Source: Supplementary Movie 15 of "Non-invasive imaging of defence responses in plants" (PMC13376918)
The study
The authors engineer Nicotiana benthamiana and Arabidopsis plants that make their own light through the fungal bioluminescence pathway, with the luciferase gene under a promoter responsive to salicylic acid or jasmonic acid, and film them with consumer cameras during development and under attack.

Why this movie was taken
It is part of a long-term series on normal, untreated development, with one movie each for a constitutive control, a jasmonate reporter and this salicylic acid reporter. One panel shows an N. benthamiana line in which the WRKY70 promoter (activated by salicylic acid, repressed by jasmonates) drives luciferase nnLuz; the other pathway genes are always on. No substrate or excitation light is added. Light can also depend on the tissue's metabolic activity. Colour is luminescence intensity, black/blue low to yellow/white high (bar 2 to 83, units not stated). 30 s exposures, ISO 400, every 30 min; filming began at the 4-leaf stage. The printed clock runs from 0 to 51 days. Label: "Growth and flowering". No scale bar.

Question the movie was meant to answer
Where in the plant, and when, does the salicylic acid reporter give light during undisturbed growth and flowering?

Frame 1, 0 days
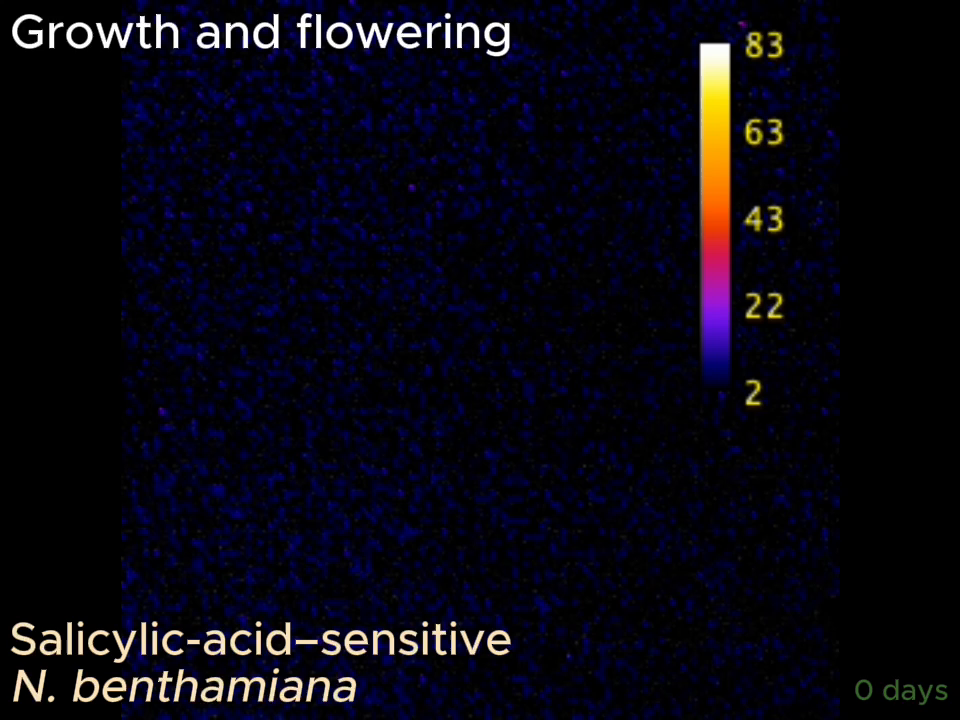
The plant is a young Nicotiana benthamiana, at the four-leaf stage, that makes its own luciferin. In the fungal pathway, caffeic acid, an ordinary phenylpropanoid intermediate, is converted to hispidin and then hydroxylated to 3-hydroxyhispidin, which luciferase oxidises with oxygen to release light. Here the upstream enzymes are always on, while nnLuz is made only where the WRKY70 promoter is active. WRKY70 is known from other work as a node between two defence hormones: salicylic acid raises its expression, largely through NPR1, and jasmonates lower it. Light should therefore mark cells where that balance favours salicylic acid, provided they also have enough caffeic acid, NADPH and oxygen. The movie asks where and when this happens without attack, as leaves expand, age and give way to flowers.

At day 0 no leaf, petiole or shoot apex emits detectably: the field holds only scattered camera noise near the bottom of the scale, with no plant outline. The young shoot's reporter output is thus below what a 30 s exposure can register, probably because WRKY70 promoter activity is low in unstressed juvenile leaves. Limited luciferin supply or simply little tissue could also explain it, so darkness does not prove that salicylic acid is absent.

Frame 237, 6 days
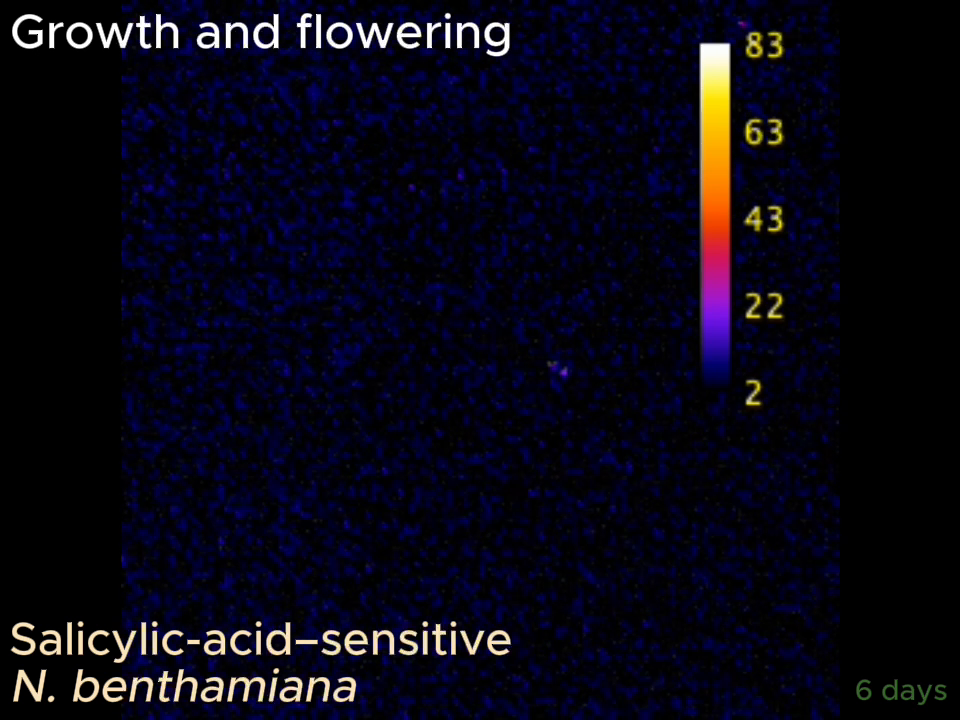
The plant's leaves and shoot apex still give no detectable WRKY70 reporter outline after six days, a period in which a four-leaf seedling would normally be expanding leaves and adding new ones. No blade, vein or apex outline rises above camera noise, so any growth has not brought enough nnLuz and luciferin together to register. This fits a low salicylic acid output in undisturbed young tissue. The constitutive line, filmed with the same settings, already shows its small shoot on day 6, more than ten times brighter than anything here if the scales share units, so a weak luciferin supply at this age is a poorer explanation, though that is a different plant.

The one exception is a tiny pair of points, absent in the first frame, bright within about three hours, and fading to near the bottom of the scale by days 4 to 6. The points draw apart by about a third over the first three and a half days as one creeps outward. A sensor defect would stay put, so this is probably living tissue near the shoot tip. Its sudden onset suggests a small injured patch raising salicylic acid, or young tissue uncovered by a moving leaf; neither is shown.

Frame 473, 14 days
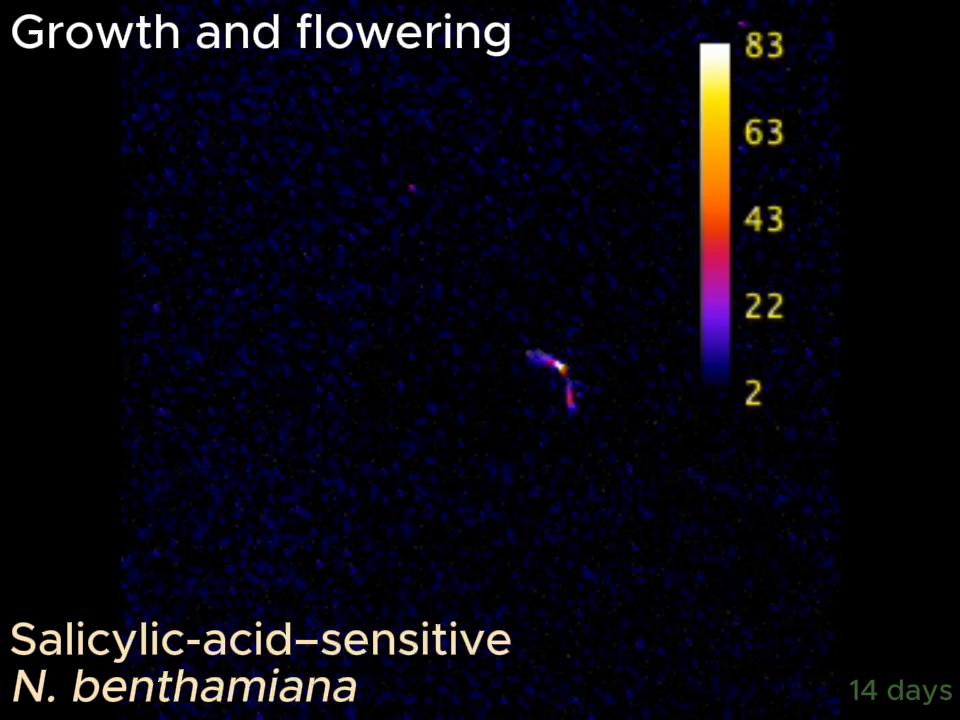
Salicylic acid reporter output has switched on abruptly in one small part of the plant, while everything else stays below detection. The two faint points go on separating and sink into the noise near day 11; then a short bent streak appears in the same place and climbs to the top of the scale within about 16 hours, between days 11 and 12. Its total light then stays level to day 14 while it lengthens into two narrow, diverging arms and roughly doubles its reach.

Such a jump is too fast for growth alone. Promoter activation, a local luciferin surge, or an organ uncovered by a moving leaf could each produce it; the constitutive plant brightens only gradually over these days, which makes a general rise in luciferin less likely.

The slender shape suggests petioles, small leaves seen edge-on, or the shoot apex, but with no plant outline I cannot tell which. An ageing cotyledon or lowest leaf is a candidate, because salicylic acid and WRKY70 expression rise in senescing leaves in Arabidopsis. Young growing tissue is the main alternative: the arms lengthen without gaining light, as growing organs with a fixed output would. If senescence is the cause, the light should fade as the tissue dies.

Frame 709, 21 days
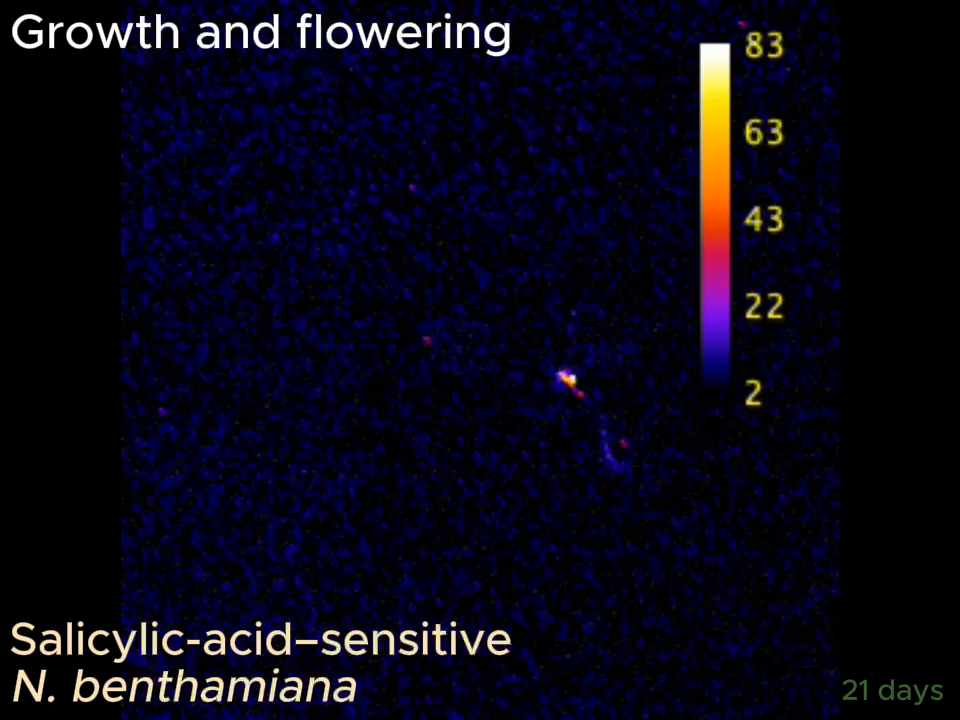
The salicylic acid reporter is now strongest in what is probably the shoot apex and its youngest leaves, and it fades in tissue that grows away. A compact core stays near the top of the scale for the whole week, while the two arms move outward from it and dim. The whole plant jumps sideways once, on day 15, but the arms also move relative to the core. The arm on one side opens by about day 17 into thin, broken outlines, as an unfolding blade would, and by day 21 only an outlying point remains. That point moves steadily outward, as a leaf tip would; a second travels beside the other, fading arm.

This makes my preferred ageing-cotyledon explanation unlikely, since a dying organ would not keep a bright centre while its outer parts advance. In the expanding leaves, WRKY70 promoter activity may fall, cell enlargement may dilute nnLuz, or luciferin supply may drop. The apex need not be rich in salicylic acid: the constitutive plant at day 21 also has a tip some twenty times brighter than its expanded blades, and in other N. benthamiana with this pathway a bright shoot apex was put down to cell density (PMC7164954). The lingering tip light may mark local salicylic acid signalling, but that is a guess.

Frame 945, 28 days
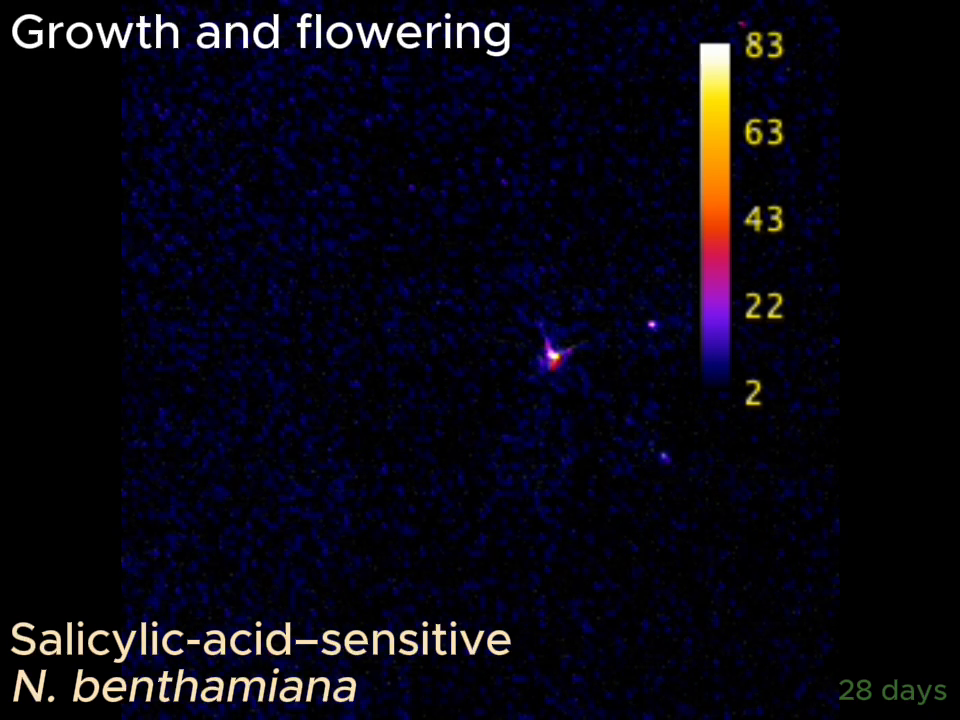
The apex keeps producing young organs that carry salicylic acid reporter output, and this output is lost as each one matures. The core stays near the top of the scale, separates into two lobes by days 22 to 24, then becomes a small star of short, unequal arms by days 26 to 28, as successive leaf bases or young leaves around a shoot tip would look from above. Meanwhile the older blade outline fades out by about day 23. The light therefore seems to follow a developmental stage rather than one lasting group of cells, whether through WRKY70 promoter activity or rich luciferin supply.

The core and an outlying point jump together in one step on day 25, so the whole plant was displaced, probably by handling; stem growth would not carry both equally. The arms could include early flower buds, but no flower is recognisable.

Isolated points beyond the core come and go. The one I took for a leaf tip keeps travelling outward until about day 23, then is lost. Beyond the fading arm on the other side, a close pair flares to near the top of the scale within about eight hours on day 23 and dims over the next three days; another point appears by day 28. They suggest brief local activity, possibly at leaf tips, rather than a lasting tip pattern.

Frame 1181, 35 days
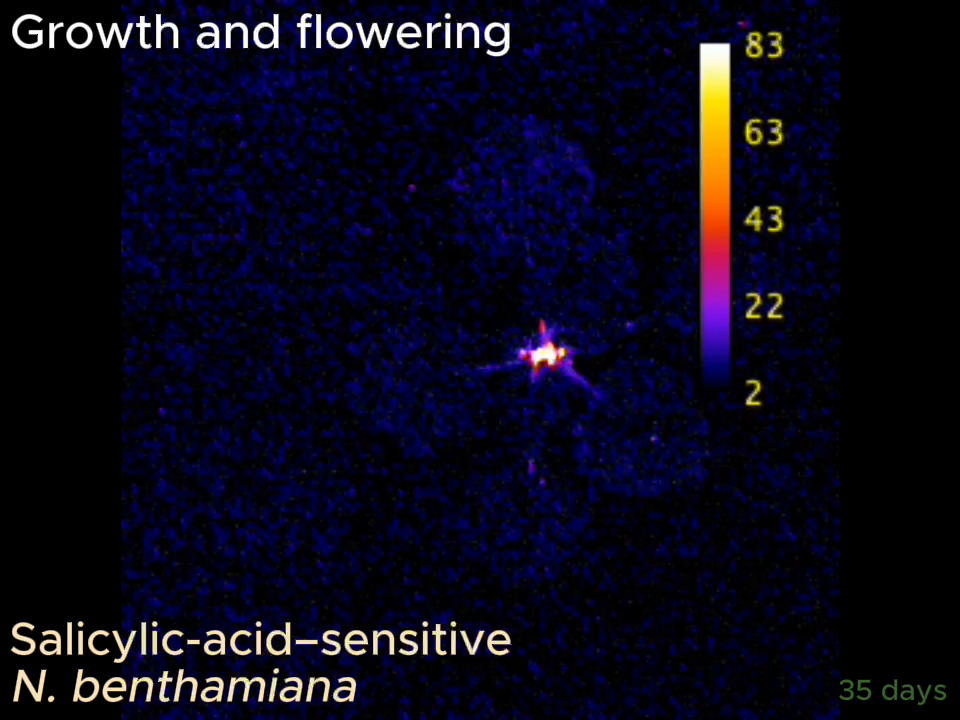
The shoot tip has changed from making a small star of young leaves to building a crowded group of strongly emitting organs. Its compact core weakens and breaks into several separate spots on days 30 to 31, with a brief recovery between, then brightens from day 32 into a larger, top-of-scale cluster by day 35. Flower buds forming as the plant turns reproductive are a likely source, but axillary shoots or young leaves remain possible because no petal or open flower is recognisable.

Expanded leaves now emit too, so my statement that output is lost at maturity was too strong: it falls to a low level. Faint rounded blades emerge from about day 29 and persist when the core weakens, which argues against light scattered from the tip. Brighter strands, probably petioles or midribs, point toward them; vascular phenylpropanoid supply may contribute. One outlying point moves steadily outward along a faint strand, as a spot on a growing leaf would, until it reaches the printed scale bar at about days 32 to 33, so whether it then fades cannot be read. Salicylic acid or luciferin supply could underlie the general rise.

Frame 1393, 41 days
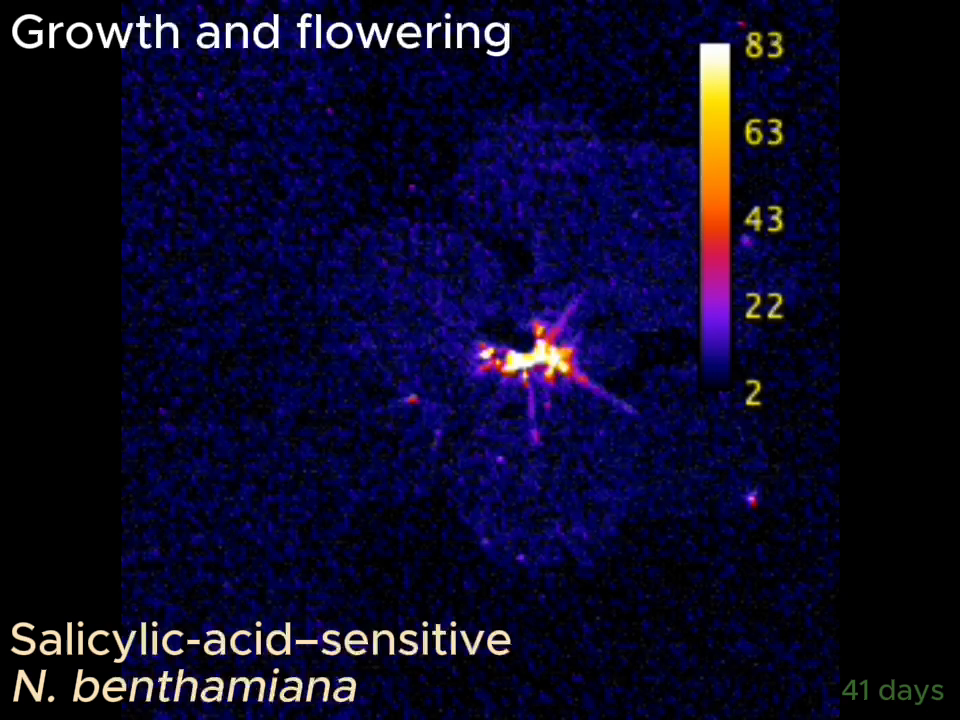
The shoot tip keeps adding strongly emitting organs: from day 38 its cluster spreads sideways into separate clumps, which suits a branching shoot with flower buds, though no open flower is recognisable. The whole plant also steps up: late on day 37 its total light roughly doubles within about half a day, blades included, and overlapping blade outlines show by days 40 to 41. The constitutive plant more than doubles over the same clock hours, and its lowest leaf looks collapsed before and spread afterwards. A shared change in metabolism or luciferin supply, perhaps after watering, is therefore a better explanation than salicylic acid alone.

During that step a forked strand, probably petioles or a petiole with a side vein, appears near the top of the scale within about three hours, its outer parts first and its inner stretch next. The inner stretch vanishes on day 39, returns for one branch around day 40 and goes again while the outer parts persist; these weaken, partly recover, then nearly disappear at once on day 41. Such sharp, piecewise changes suit an overlying leaf moving across the strand better than changing promoter activity, though a local salicylic acid rise is not excluded.

Small bright points on the margins of two blades move outward with them, strengthening the leaf-tip reading.

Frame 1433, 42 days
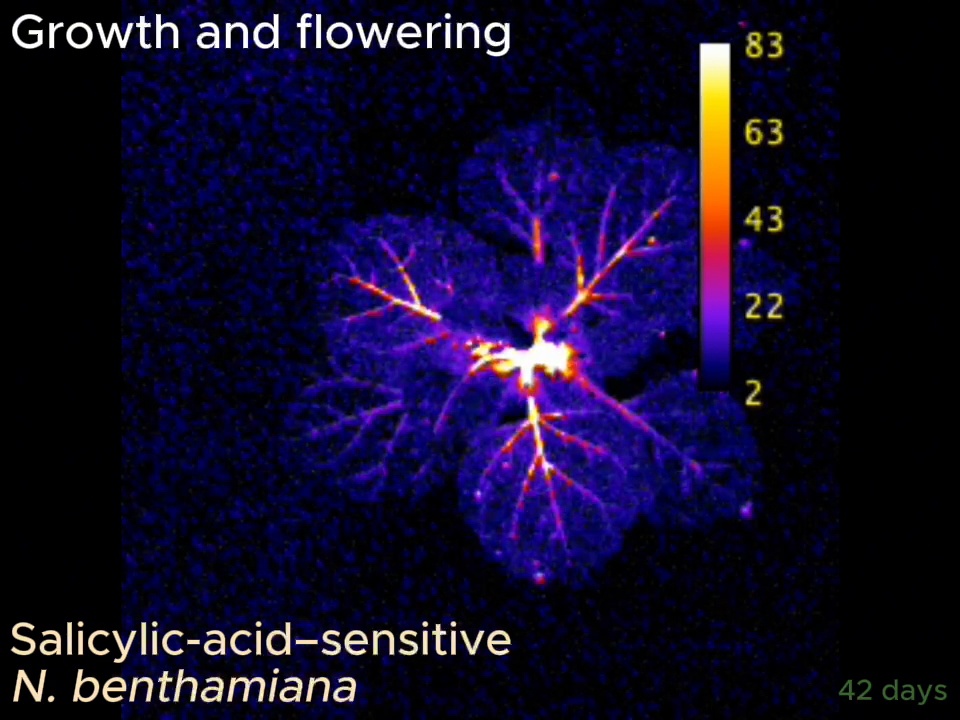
The plant mounts a sudden, whole-plant vascular response. For most of the interval only the shoot tip, some petioles and short stretches of midrib emit clearly, while the blades brighten modestly. Then, within about six hours, midribs and branching side veins light up in at least six leaves, with the strongest approaching the top of the scale and the tissue between them staying dim. Background noise barely changes, so this is not a camera gain shift.

Near-simultaneous onset across leaves argues against one ageing or injured leaf as the source. The constitutive plant shows no such vein network and hardly changes over these hours, so a general surge of luciferin is less likely than something particular to this plant. A trigger such as altered water status, or a mobile signal travelling through the vasculature, could raise WRKY70 promoter activity around the veins. Alternatively, vascular cells rich in phenylpropanoids may have received extra luciferin precursor in this plant, making existing nnLuz brighter without more salicylic acid.

The forked strand of days 37 to 41 came and went in sharp pieces and only in one place, so I would not read it as a smaller version of this vein response.

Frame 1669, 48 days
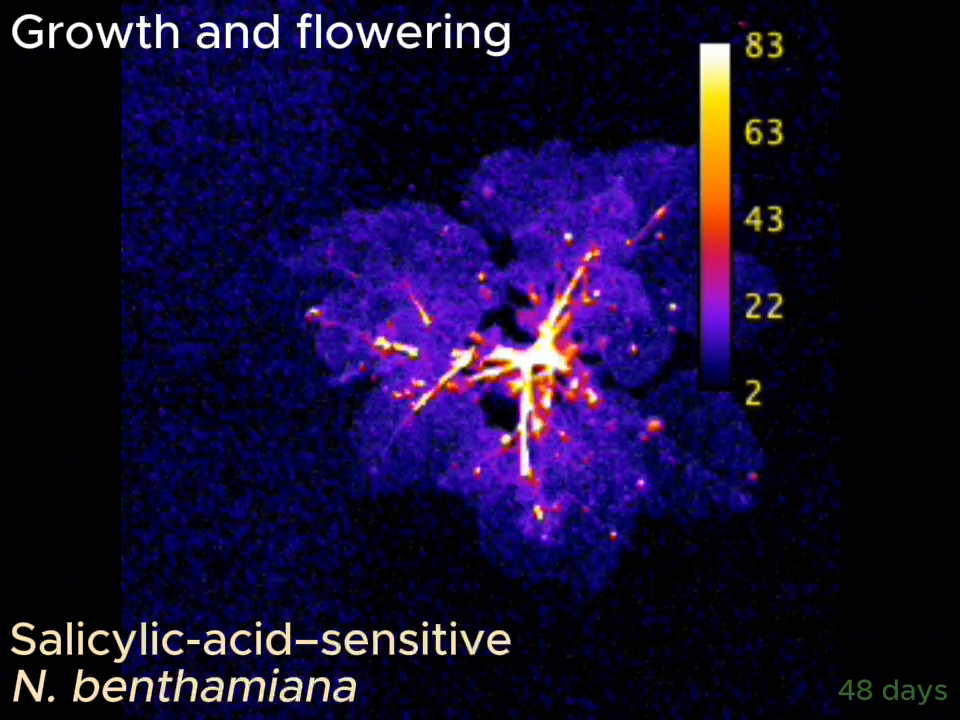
The vein response subsides while the plant shifts its light to elongating shoots. Midribs and side veins stay bright through day 43, then fade leaf by leaf, to about half by day 45 and few traceable by day 46. Onset within hours but decay over days suits a transient trigger followed by loss of nnLuz, although depletion of a luciferin precursor would look similar. Shading by new organs cannot explain it all, since outlying veins fade too.

From day 44, straight, top-of-scale axes extend from the shoot tip across older leaves, and compact bright spots multiply around them. These are probably flowering branches bearing buds or small bracts, but no open flower is recognisable. Many spots lie near the axes, so my leaf-tip explanation does not fit them all.

The whole plant's light also rises and falls about once a day. On top of that cycle the blades brighten diffusely between the veins by days 47 to 48. The constitutive and jasmonate plants share the daily cycle, with similar timing, and also brighten over these days, so luciferin supply, metabolism or growth conditions explain both changes better than salicylic acid. Leaf ageing could add to the blade rise, but nothing here requires it.

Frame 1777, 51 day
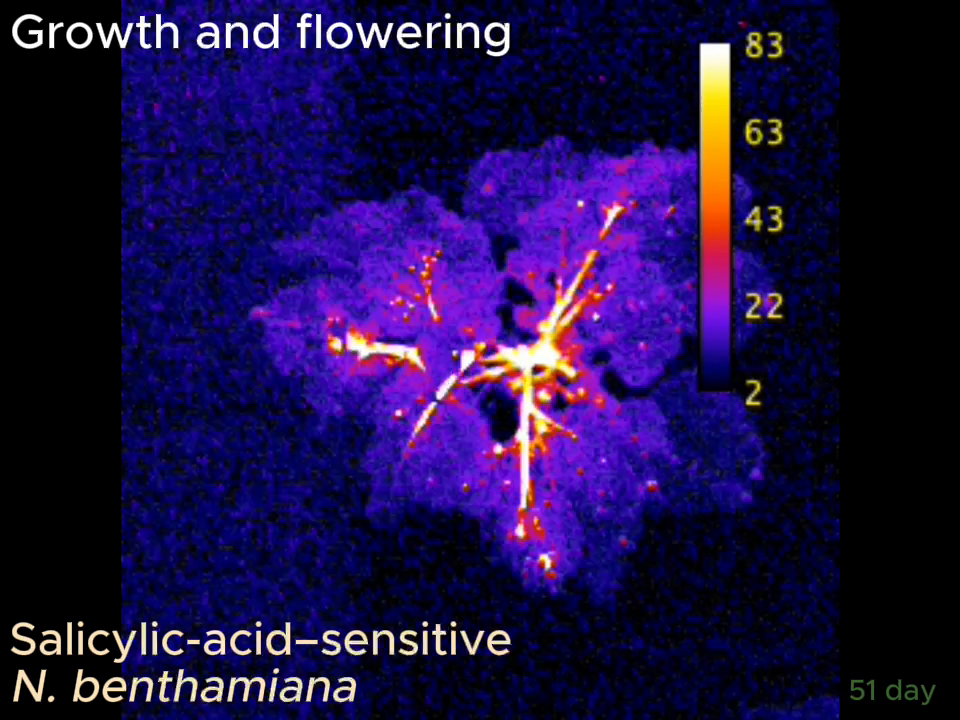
The flowering branches keep lengthening, and reporter light stays concentrated in their axes and the small organs at their ends. The downward branch extends and breaks into several bright spots near its end. On the opposite flank from the right-hand axes, one short strand gains a spray of points and another thickens into a lengthening axis with a knobbly end, as axillary branches setting buds would look, though I recognise no open flower.

The whole plant keeps cycling about once a day, blades and branches together, and each daily crest is higher than the last up to day 51; midribs do not flare again. Because the constitutive and jasmonate plants cycle with similar timing, the swings probably reflect luciferin supply, metabolism or daily growth conditions rather than WRKY70. Gradual leaf ageing could still add to the slow rise.

One strand's inner stretch disappears and returns once a day while its outer part persists: it shows around each crest of whole-plant light and is hidden around each low. Promoter activity is unlikely to switch that sharply; an overlying leaf rising and falling on a daily rhythm probably covers it. That strengthens blockage as the cause of the earlier gaps in the forked strand.

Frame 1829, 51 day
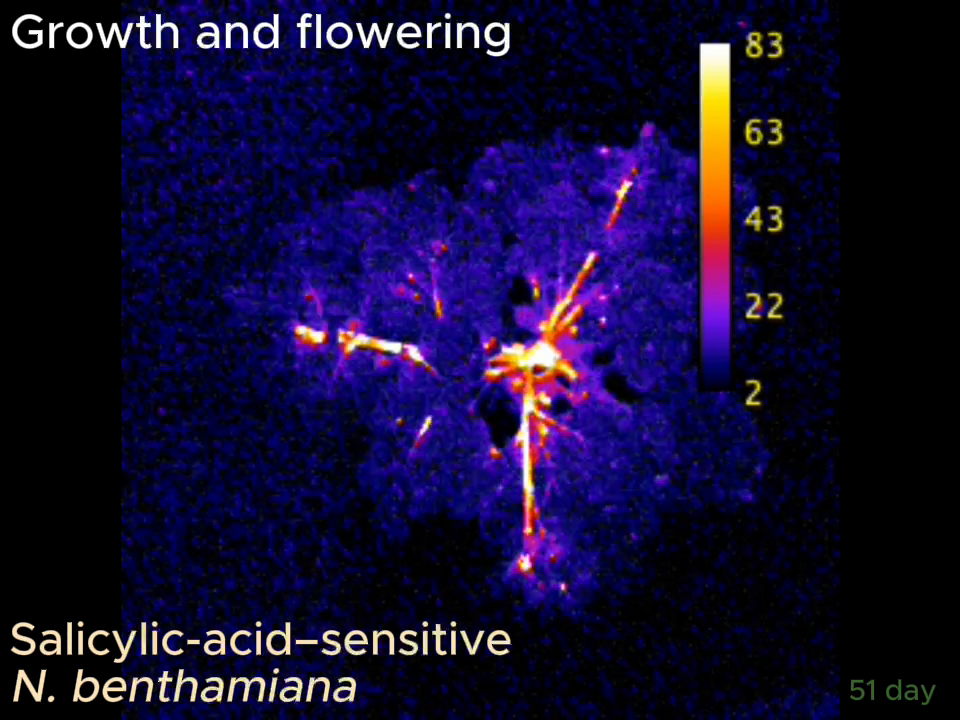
Reporter light falls across the whole shoot, blades and branches alike, while the flowering branches keep growing. The blades dim between their veins, recover partway, then dim again, and many small spots on them fade. These swings keep to the plant's daily cycle, so the recovery is simply the next crest, about a fifth lower than the last. Branch axes and the central cluster still reach the top of the scale, but the area that does so shrinks by nearly half, so the drop is not confined to the leaves. The constitutive and jasmonate plants also cycle, and lose about a fifth between the same crests, so a shared change in luciferin supply, metabolism or growth conditions is more likely than lower WRKY70 promoter activity. The printed day has not advanced although more than one cycle has passed, so the clock has probably stopped.

The upper-right and left axes extend outward, and the left one's terminal knob separates from the rest across a dark gap, probably an overlying leaf or bract. These branches are probably carrying buds, but I still recognise no open flower.

The lower-left strand again loses its inner stretch early. Its outer part lengthens as the blades recover and shortens as they dim, as daily leaf movement would produce.

